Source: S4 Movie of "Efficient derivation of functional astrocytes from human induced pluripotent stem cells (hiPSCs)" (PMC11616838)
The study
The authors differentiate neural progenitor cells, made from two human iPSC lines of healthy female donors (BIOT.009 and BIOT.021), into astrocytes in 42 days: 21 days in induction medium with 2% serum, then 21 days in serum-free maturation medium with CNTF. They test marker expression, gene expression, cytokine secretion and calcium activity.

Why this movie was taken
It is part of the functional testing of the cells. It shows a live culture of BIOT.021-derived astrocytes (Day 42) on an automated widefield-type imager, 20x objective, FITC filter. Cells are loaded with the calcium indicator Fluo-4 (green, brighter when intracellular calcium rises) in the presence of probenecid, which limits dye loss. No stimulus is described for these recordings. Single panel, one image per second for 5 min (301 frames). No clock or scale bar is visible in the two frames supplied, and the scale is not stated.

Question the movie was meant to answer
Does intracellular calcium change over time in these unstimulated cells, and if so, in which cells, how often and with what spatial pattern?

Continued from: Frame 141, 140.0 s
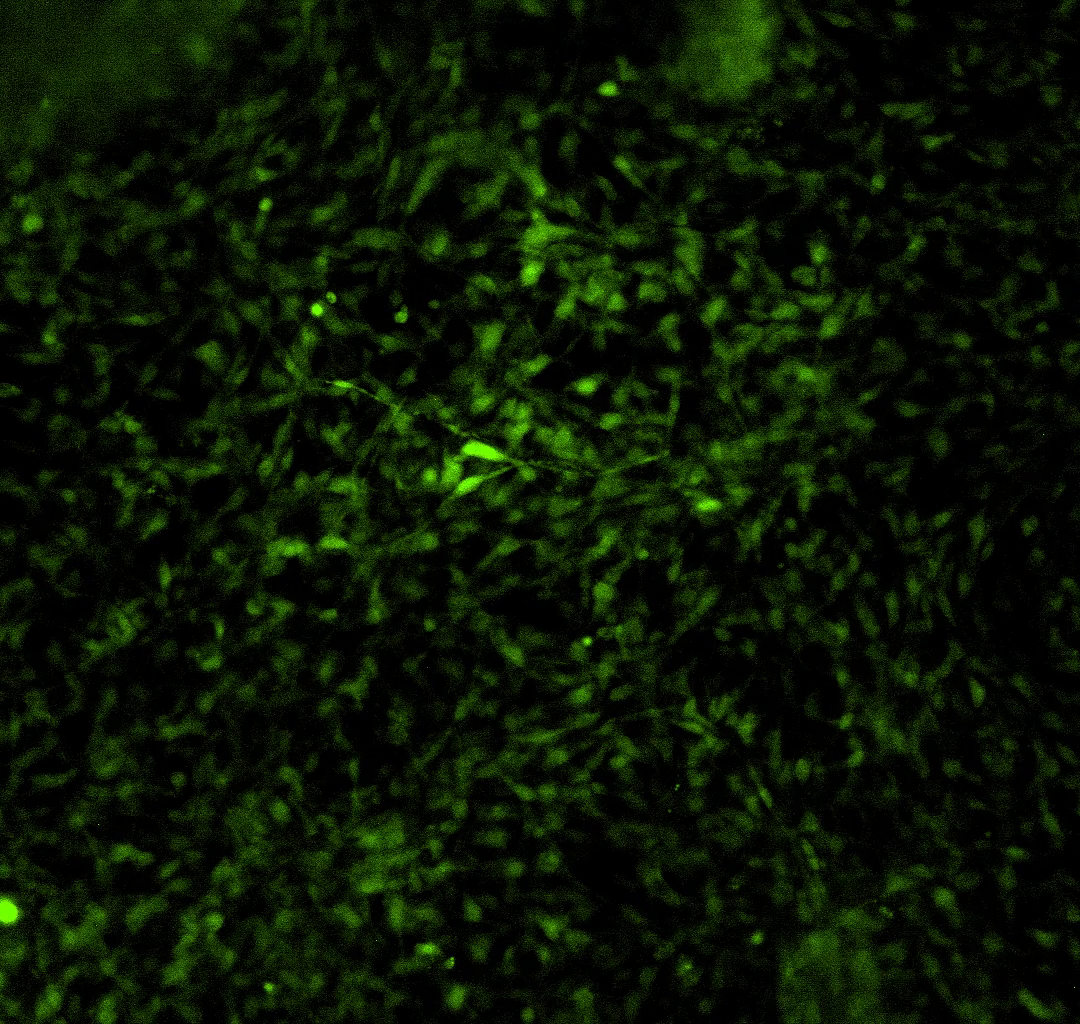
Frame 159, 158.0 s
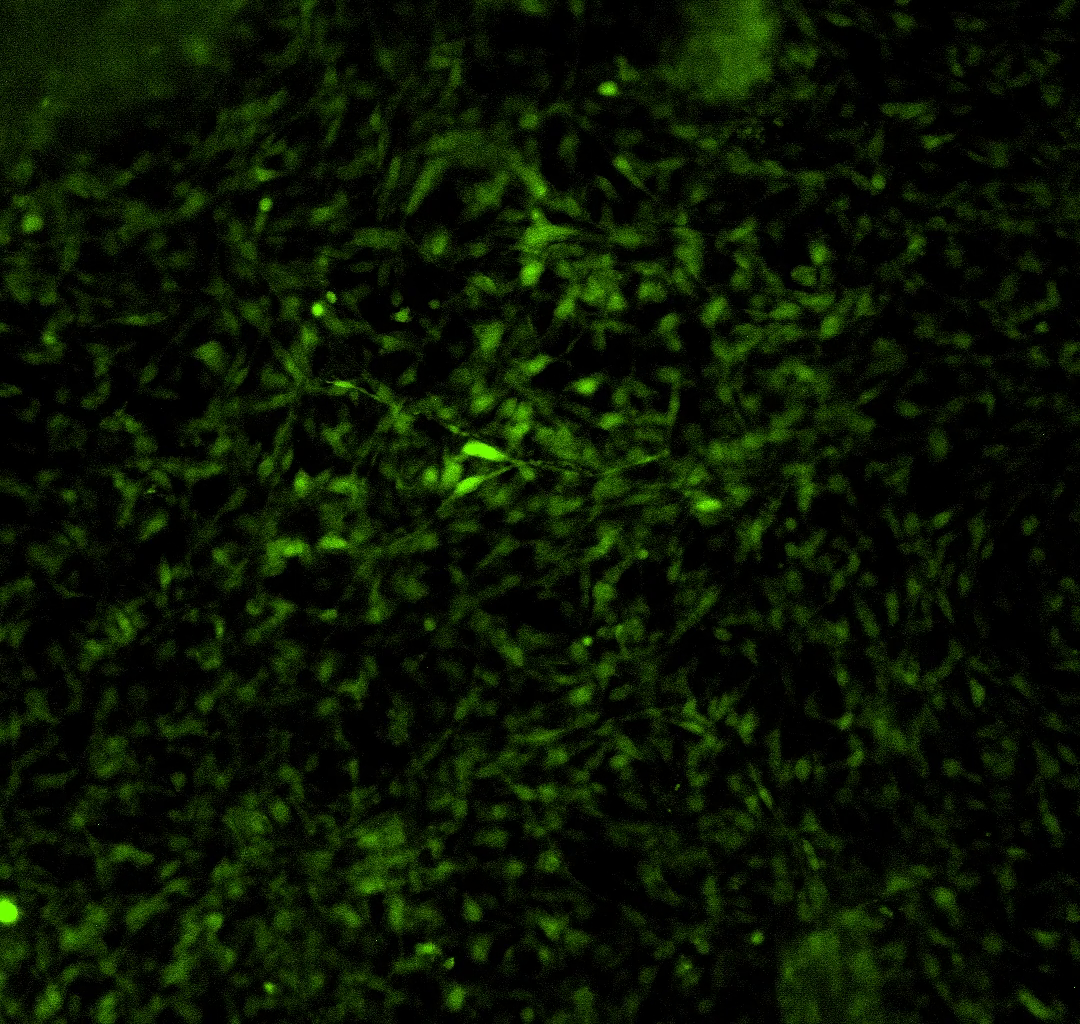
One astrocyte reaches the top of a second spontaneous calcium rise. This small cell, just above and to one side of the two short bright cells, peaked near 54 s and had returned to rest; its Fluo-4 signal has crept up since about 120 s, climbs more steeply from about 150 s and stands out at 158 s. It stays in place and the cells touching it hold steady, so a focus shift is unlikely. A slow foot followed by a steeper climb fits calcium sensitising IP3 receptors until release becomes self-reinforcing, though membrane entry is possible. Repeating after about 100 s, the cell appears to cycle rather than to fire once.

Other scattered cells also rise and fall, with peaks near 151 and 155 s in distant parts of the sheet, without any ordered spread. The cell wedged between the pair's bodies continues to dim from its maximum near 131 s. The compact body below the centre keeps fading slowly, favouring dye loss from a damaged cell over ordinary pump clearance.

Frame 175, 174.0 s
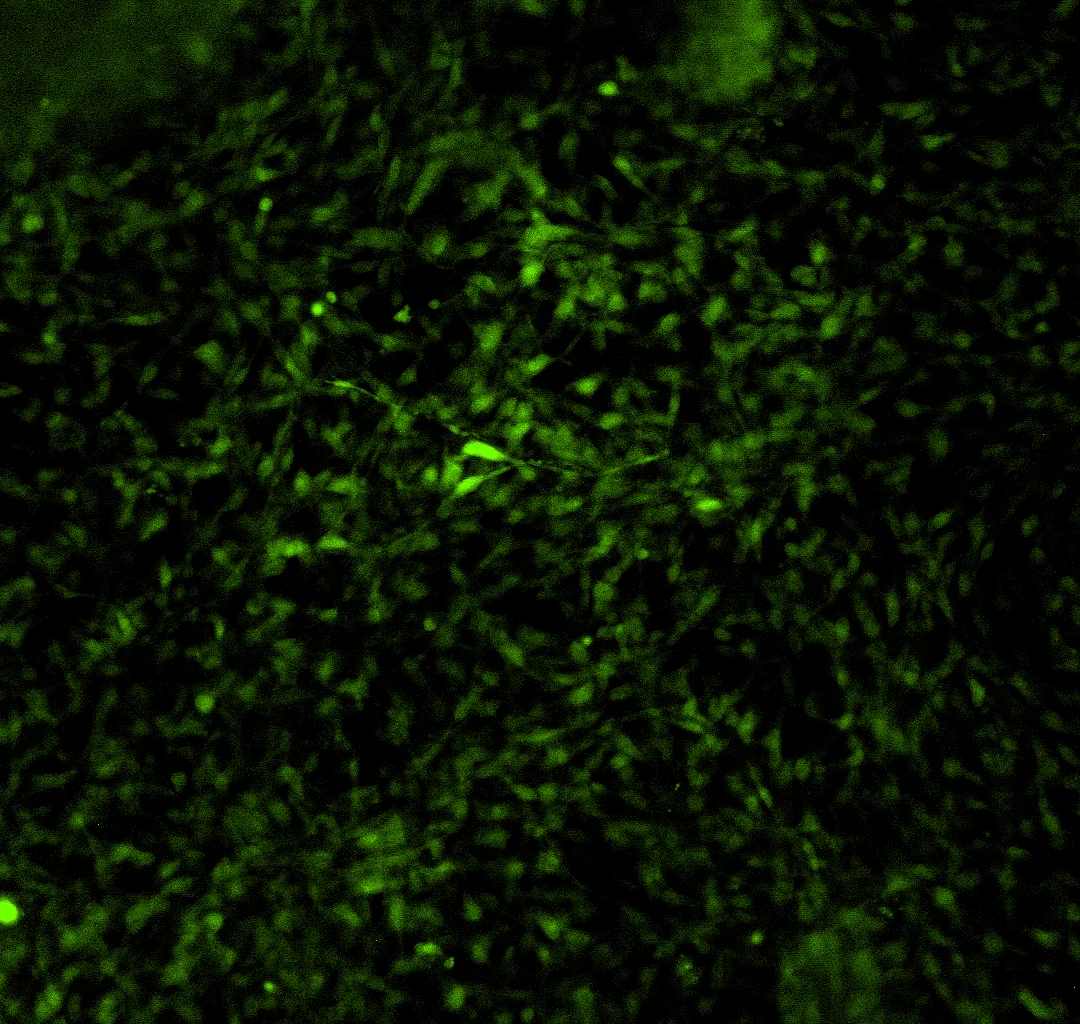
The rounded astrocyte that gave the large transient near 75 s, below and to one side of the two short bright cells, fires a second time. After returning to rest near 105 s, its Fluo-4 signal crept up slowly through the 140s and 150s, steepens from about 167 s and stands out clearly at 174 s. The neighbours hold steady, so dye loss cannot explain the change and a focus shift is unlikely. The slow foot and steep rise would fit refilled stores and IP3-receptor release amplified by calcium itself, though membrane entry is possible.

The small cell that brightened at 158 s peaks within a couple of seconds and then weakens through 174 s, as pumps clear its calcium. The crescent-shaped cell above the two short bright cells gives a third flash, at 170 s, again lasting only a few seconds. These cells lie fairly close together, but their different speeds and the quiet cells between them favour independent firing over a wave. The compact body below the centre dims further, again fitting dye loss.

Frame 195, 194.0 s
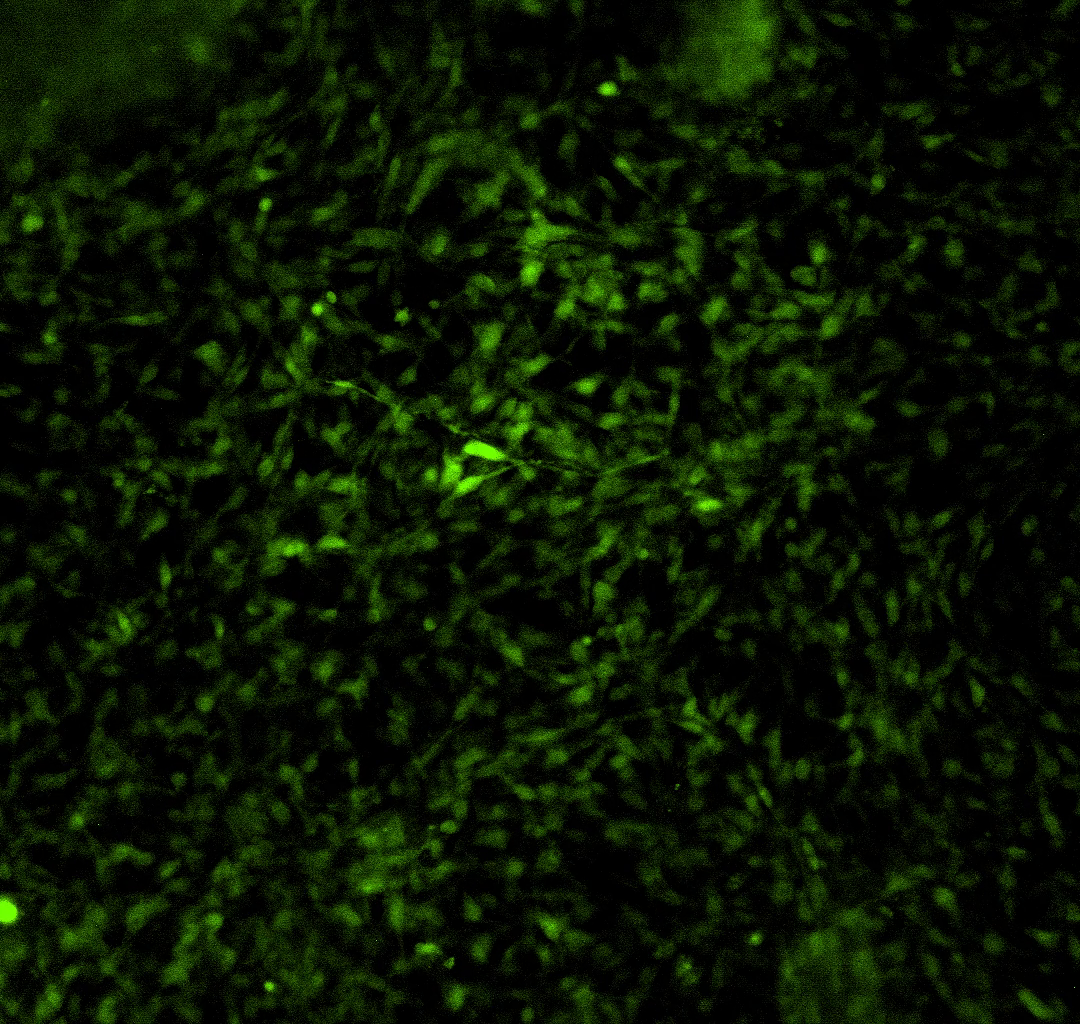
The rounded astrocyte that first fired near 75 s peaks at about 177 s, some 102 s after its first peak, and begins to clear its calcium. Its Fluo-4 signal falls through the 180s but at 194 s still holds roughly 40% of the rise, so this recovery is slower than the first. SERCA and plasma-membrane pumps probably drive it, with some release or entry continuing against them.

The broad hazy cell beyond the tips of the pair's processes fires a fourth time, at about 182 s, keeping its rhythm of roughly a minute or less. The small isolated cell below the bright pair also shows a clear transient, peaking near 182 s and falling again by 194 s.

Meanwhile, the cell wedged beside the bright elongated pair brightens again after its slow maximum near 131 s, from about 175 s onward, and is still climbing at 194 s. Such a slow rise may mean calcium entry or repeated release outpacing the pumps. The pair touching it does not visibly follow, though its upper cell is almost too bright to show a rise, and no wave links the active sites.

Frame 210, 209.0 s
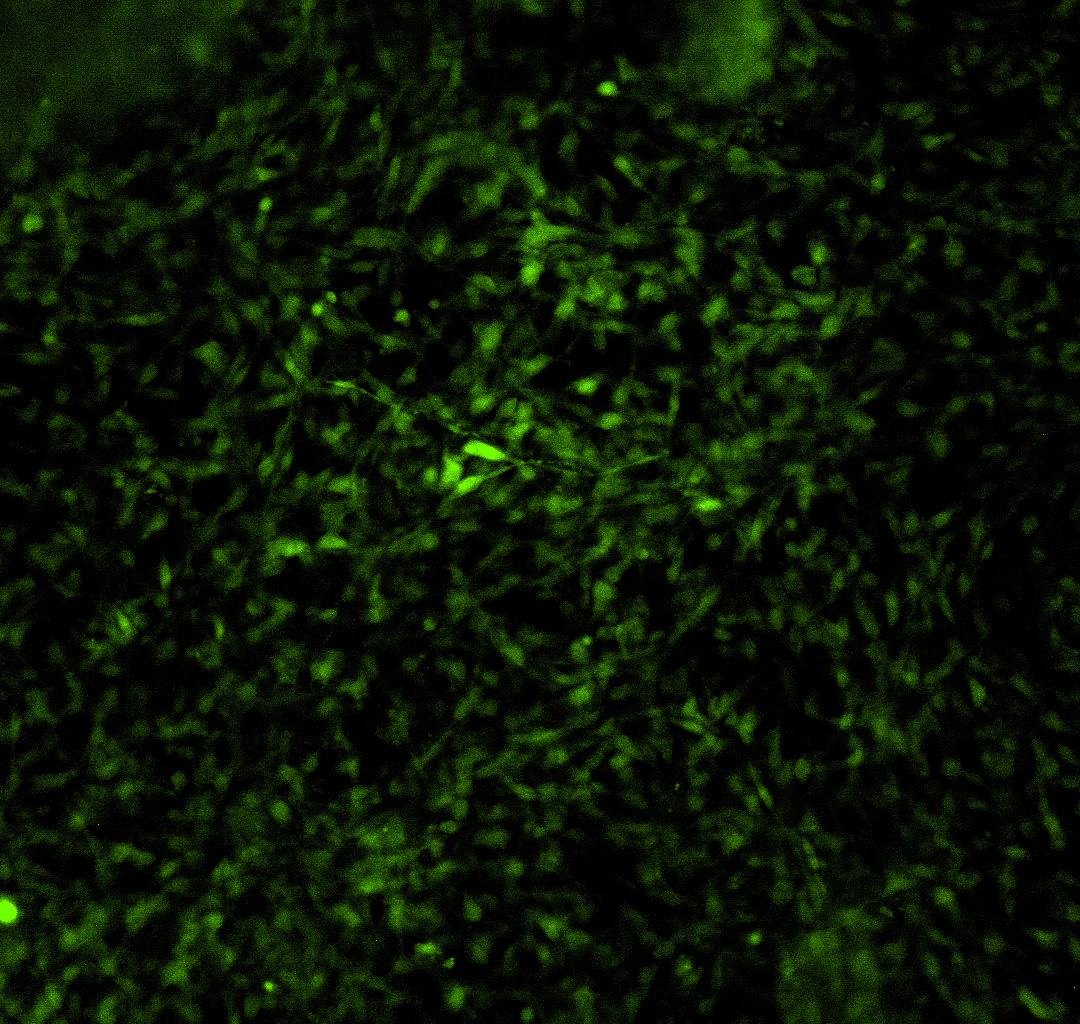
A cell seen active earlier fires again while most of the sheet stays near rest. The rounded cell in the crowded lower part of the sheet, which doubled its signal near 16 s and rose again near 76 s, had dropped to rest by about 180 s; it jumps at 197 to 199 s, then falls to a flickering, raised level that lasts to 209 s. A sharp peak on a sustained plateau fits store release followed by continued entry or repeated small releases.

A second cell, between it and the two short bright cells, climbs from about 190 s to a peak near 206 s. Its rise began before the first cell's jump, so it is not a response to it, and independent firing remains likelier than a wave. The rounded cell that fired near 177 s reaches rest by about 207 s.

The cell wedged beside the elongated pair reaches its maximum near 209 s, more than 30 s after it began to brighten, suggesting continued calcium entry or repeated release rather than one brief discharge. The isolated cell below the pair keeps sinking from its peak near 182 s, probably by pump clearance.

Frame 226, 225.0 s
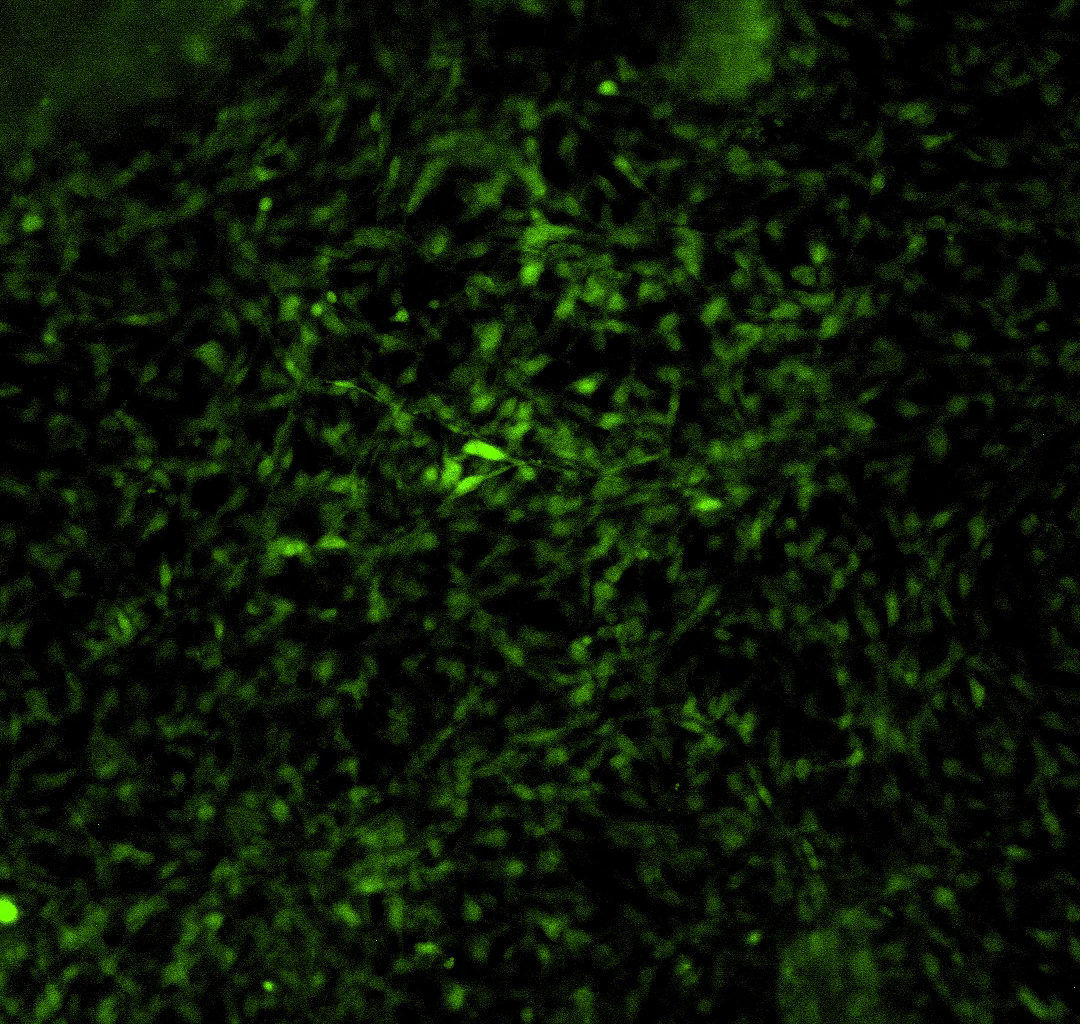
One astrocyte clears its calcium while the cells around it stay near rest. The rounded cell below the two short bright cells, which peaked near 206 s, still stands out at 209 s but is close to its starting Fluo-4 level by 225 s. This supports a spontaneous event ended by SERCA and plasma-membrane pumps. Scattered cells elsewhere keep rising and falling, more of them than in the first two minutes, but again without spatial order.

The cell wedged beside the elongated pair passes its maximum and loses nearly half of its rise by 225 s. Pumps appear to be overtaking entry or release there. The small cell where the pair's processes converge begins to brighten from about 217 s, its first clear rise after a slow drift. It lies close to the wedged cell, so local signalling is possible, but no ordered spread passes between them.

A compact round body above and to one side of the pair fades gradually, more consistent with dye loss than with a transient.

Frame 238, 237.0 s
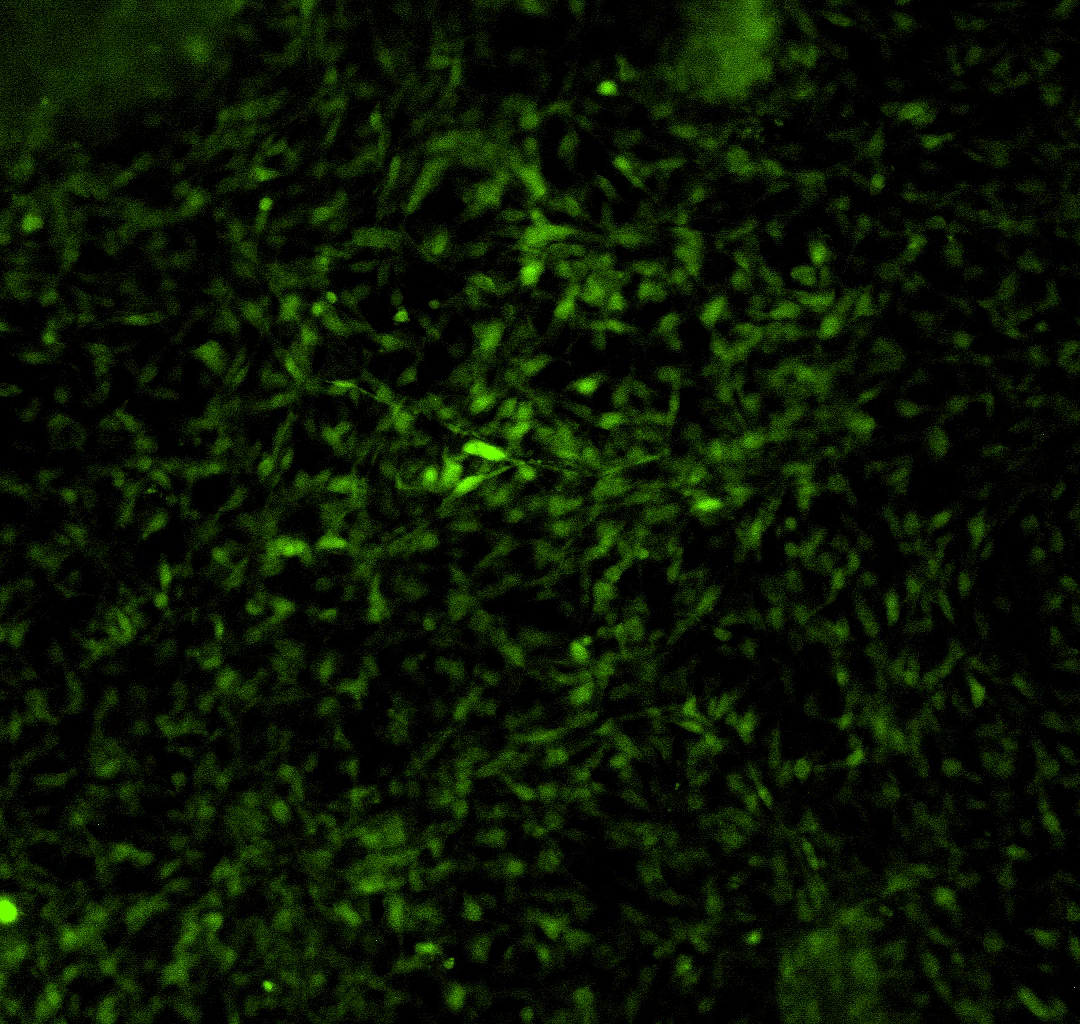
A rounded astrocyte well below the bright elongated pair, next to the compact body, fires for a second time. It peaked near 76 s; now it is moderately bright at 225 to 231 s and stands out more by 235 to 237 s while most cells around it stay near rest. Store release through IP3 receptors or brief calcium entry could do this, but its decay is still to come. The broad hazy cell beyond the pair's processes gives its fifth transient at about 230 s.

Two cells near the bright pair rise together: the small cell where the processes converge, climbing since about 217 s, and the small cell on the outer side of the wedged cell, climbing since about 222 s. The wedged cell between them meanwhile eases down. Local IP3 or ATP signalling could link these close cells, but no order of spread is visible, so independent activity remains equally plausible.

A rounded cell touching the one that fired near 75 and 177 s also begins its first rise, more than doubling by 237 s. Many other scattered cells are active, without a travelling front.

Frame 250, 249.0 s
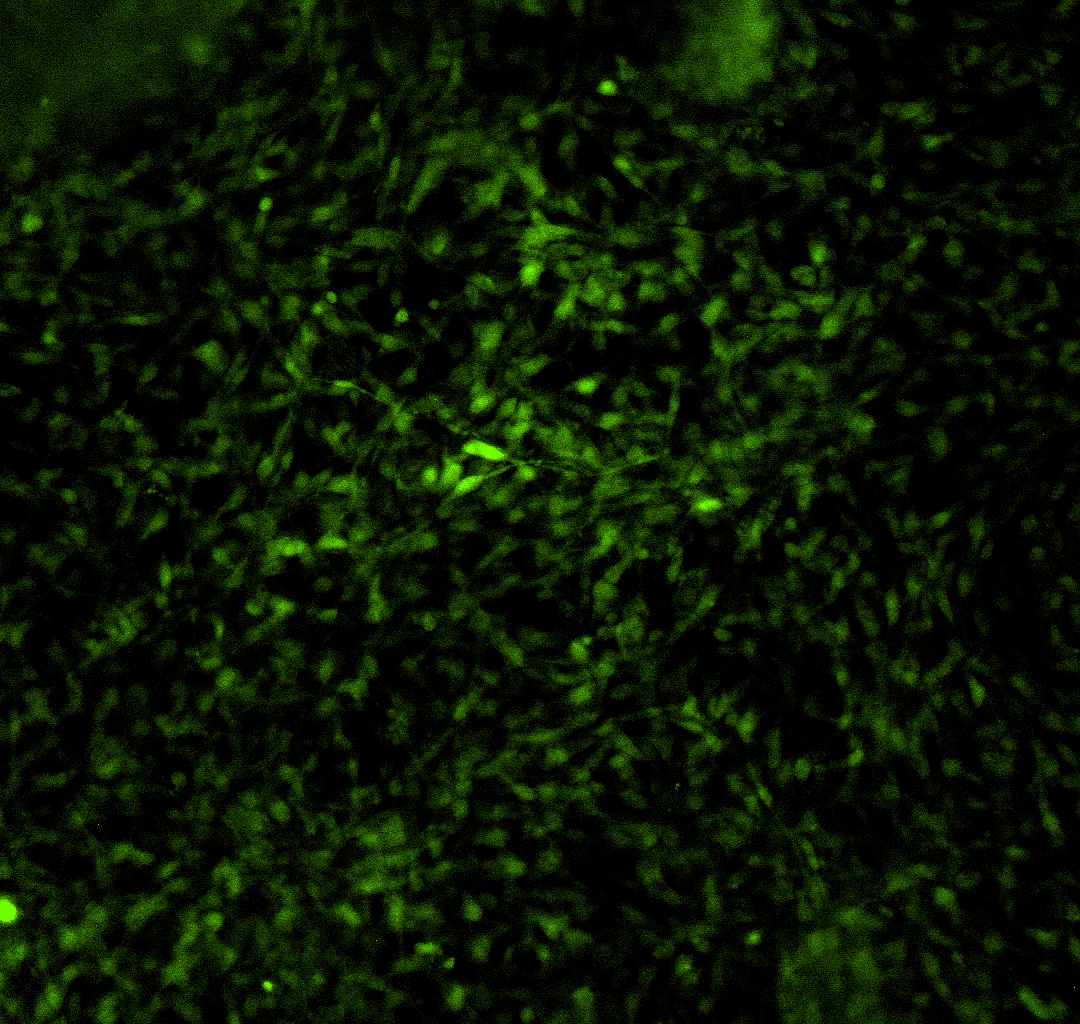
The rounded astrocyte well below the bright elongated pair clears much of its second calcium transient. Its Fluo-4 signal peaks near 239 s, weakens from about 245 s and is clearly lower by 249 s, though still above its earlier resting level, while most cells touching it hold steady. That local fall within several seconds fits SERCA and plasma-membrane pumps clearing released calcium better than dye loss, which should be slower.

A rounded cell beside the one that fired near 75 and 177 s peaks near 243 s at about three times its resting signal and is still high at 249 s. This is its first rise, and the cell it touches has stayed quiet so far.

Near the pair, the small cell on the outer side of the wedged cell peaks at about 241 s and starts to fall, while the cell where the processes converge peaks near 245 s. The wedged cell stays moderately high, so entry or repeated release probably still offsets much of the pumping. Many cells are active in these seconds, but no wave links them.

